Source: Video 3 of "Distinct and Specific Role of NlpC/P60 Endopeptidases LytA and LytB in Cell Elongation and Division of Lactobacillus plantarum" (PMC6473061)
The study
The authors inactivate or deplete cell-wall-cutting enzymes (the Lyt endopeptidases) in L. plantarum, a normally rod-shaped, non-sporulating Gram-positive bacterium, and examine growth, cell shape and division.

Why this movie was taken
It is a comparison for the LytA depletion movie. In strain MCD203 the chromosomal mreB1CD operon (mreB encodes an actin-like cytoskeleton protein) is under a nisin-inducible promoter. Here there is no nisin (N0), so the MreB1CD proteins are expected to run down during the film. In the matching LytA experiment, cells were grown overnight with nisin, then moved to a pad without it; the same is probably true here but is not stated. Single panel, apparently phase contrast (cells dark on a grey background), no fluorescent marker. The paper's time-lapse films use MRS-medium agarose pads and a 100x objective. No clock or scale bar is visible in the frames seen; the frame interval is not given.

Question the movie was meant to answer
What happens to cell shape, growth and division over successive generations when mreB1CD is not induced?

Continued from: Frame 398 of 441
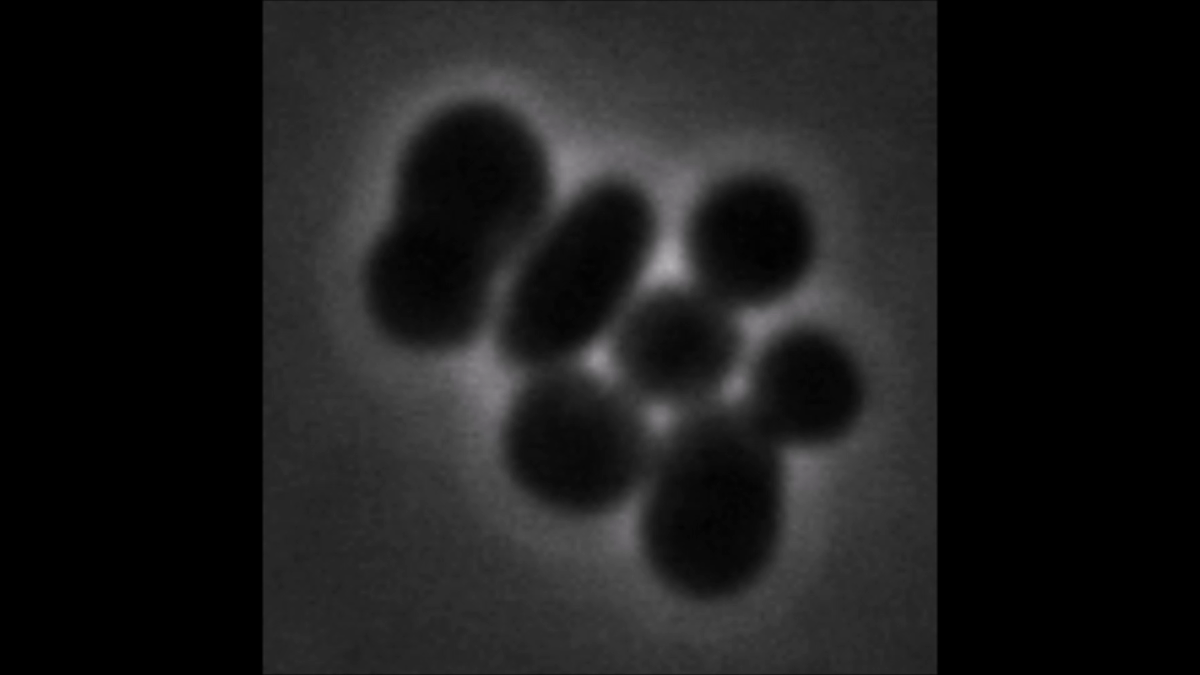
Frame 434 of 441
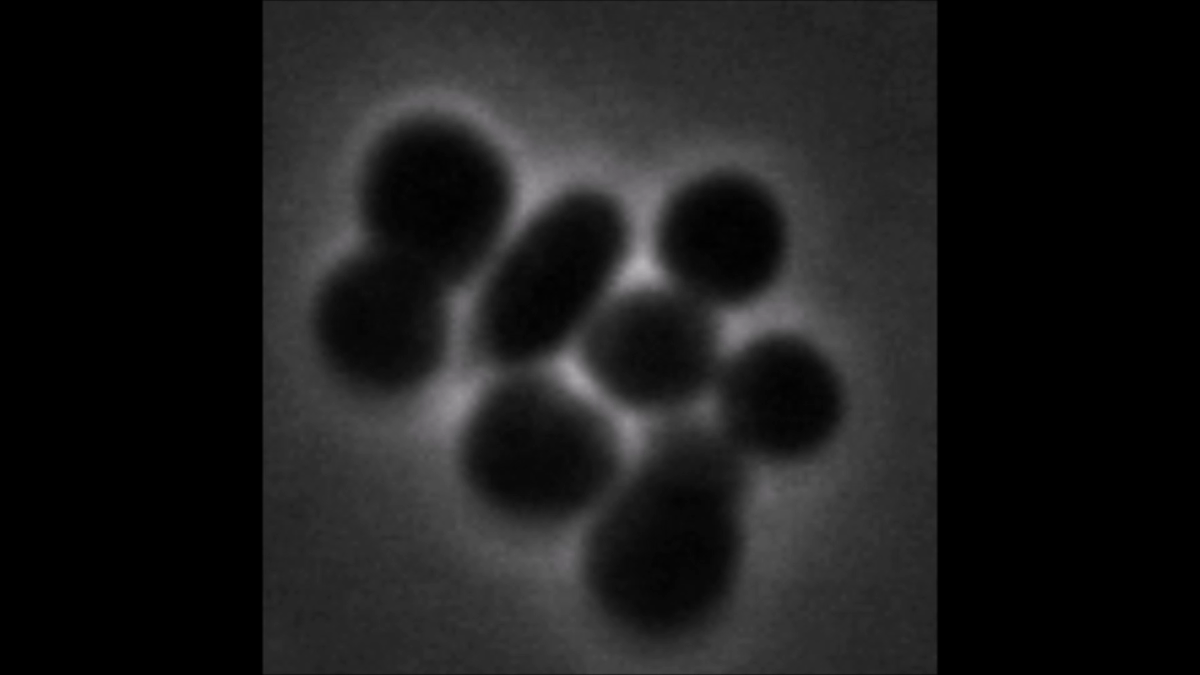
Swelling continues, and septation is still working on top of it. The outer short rod's waist, long unchanged, now narrows from both flanks to about half a lobe's width, and its two lobes round into unequal, near-spherical halves whose centres move apart. FtsZ-directed synthesis and septal hydrolysis therefore probably persist although little cylinder is being made. The halves still touch, and a septum cannot be resolved.

The smaller spheres enlarge or hold their size without gaining straight flanks; the clearest gains are in the stubby cell's round product and the sphere nearest the inner rod's flank. The oldest sphere enlarges by several per cent and stays slightly oval. The stubby cell's larger product lengthens by roughly a tenth but widens less, drawing out into a pear that tapers toward its former sister, so it enlarges without restoring a uniform diameter. This fits weakening MreB1CD guidance, though neighbour contact and softer focus also affect outlines.

The inner rod again fails to lengthen, so its shape is probably preserved old wall. None lyses: the wall apparently still withstands turgor while rod shape is lost.

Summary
*L. plantarum* builds its rod with two coupled wall activities. Side-wall insertion, guided in other rods by MreB, MreC and MreD, lengthens the cylinder, while FtsZ-directed septation makes new poles and hydrolases cut old wall for expansion and separation. Without nisin, MreB1CD should be diluted over generations. There is no clock; the film is 49 images, each held for nine frames, so times are frame numbers.

One rod (frame 1) grew and divided unequally (frames 37–73). Both daughters constricted again (frames 109–172), and the four products, from rod-like to nearly spherical, kept growing. The inner rod then cut off a near-sphere (frames 226–280). Through frame 289 the longer cells still grew mainly along their axes, so residual MreB1CD or inherited wall probably held shape.

From about frame 298 shape control diverged. The smallest cell became two spheres and the outer short rod began to bulge, while the stubby cell lengthened at constant width until about frame 343. By frame 398 growth was mainly swelling. By frame 434 there were eight compartments, two still touching as a dividing pair. Most were spherical, oval or pear-shaped and wider than the founder; one rod-like cell remained. None visibly lysed.

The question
The movie answers partly. In this lineage, cells kept growing and dividing for about three generations without nisin, but progressively lost rod shape. Shape control failed before growth or division did, and the delay fits dilution of inherited protein. In *B. subtilis*, cells without MreB also lose width control and bulge, but eventually lyse (PMC8782873); no lysis is seen here.

The wild-type film supports a real defect: over two rounds of division its cells stay rods, at least about twice as long as wide, and do not widen. It does not cover a third round. The LytA-depletion film shares bulging and small round polar products, but its cells also bend strongly, which is not seen here; the two phenotypes overlap without being identical.

Cause remains unproven. MreB1CD was not measured, the promoter is known to leak slightly in *L. plantarum* without nisin (PMC3482227), there is no nisin-grown MCD203 film, and one founder was followed. Small birth size, crowding and focus could contribute to rounding.

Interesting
The inner rod stopped growing after about frame 298 while its relatives swelled, and looks about a fifth shorter at frame 434 than at 289. It may be arrested or losing turgor, keeping old wall. I am fairly sure of the arrest, but the shortening could be tilt. Fluorescent D-amino acid pulses, a membrane-potential dye and z-stacks would test this.

Divisions were often unequal (frames 37, 226–280 and 343–398), and the products with least side wall were usually roundest. Septum placement may determine which cells lose shape first, since in *B. subtilis* MreB moves without a preferred direction in round cells (PMC5854468). Cases are few and the first came early, so depletion may not cause it. Tracking many lineages with FtsZ, MreB and nucleoid markers, with and without nisin, would tell.

The outer short rod bulged before it constricted. Between about frames 298 and 398 the half with the founder's old pole widened by about a fifth while the waist stayed nearly the same width; real narrowing came only afterwards. Width control can thus fail while a division site is stalled, and one-sided notches in such cells may reflect swelling rather than septation. I am fairly confident of the order, less of the cause. Imaging FtsZ and new wall in three dimensions would separate these.

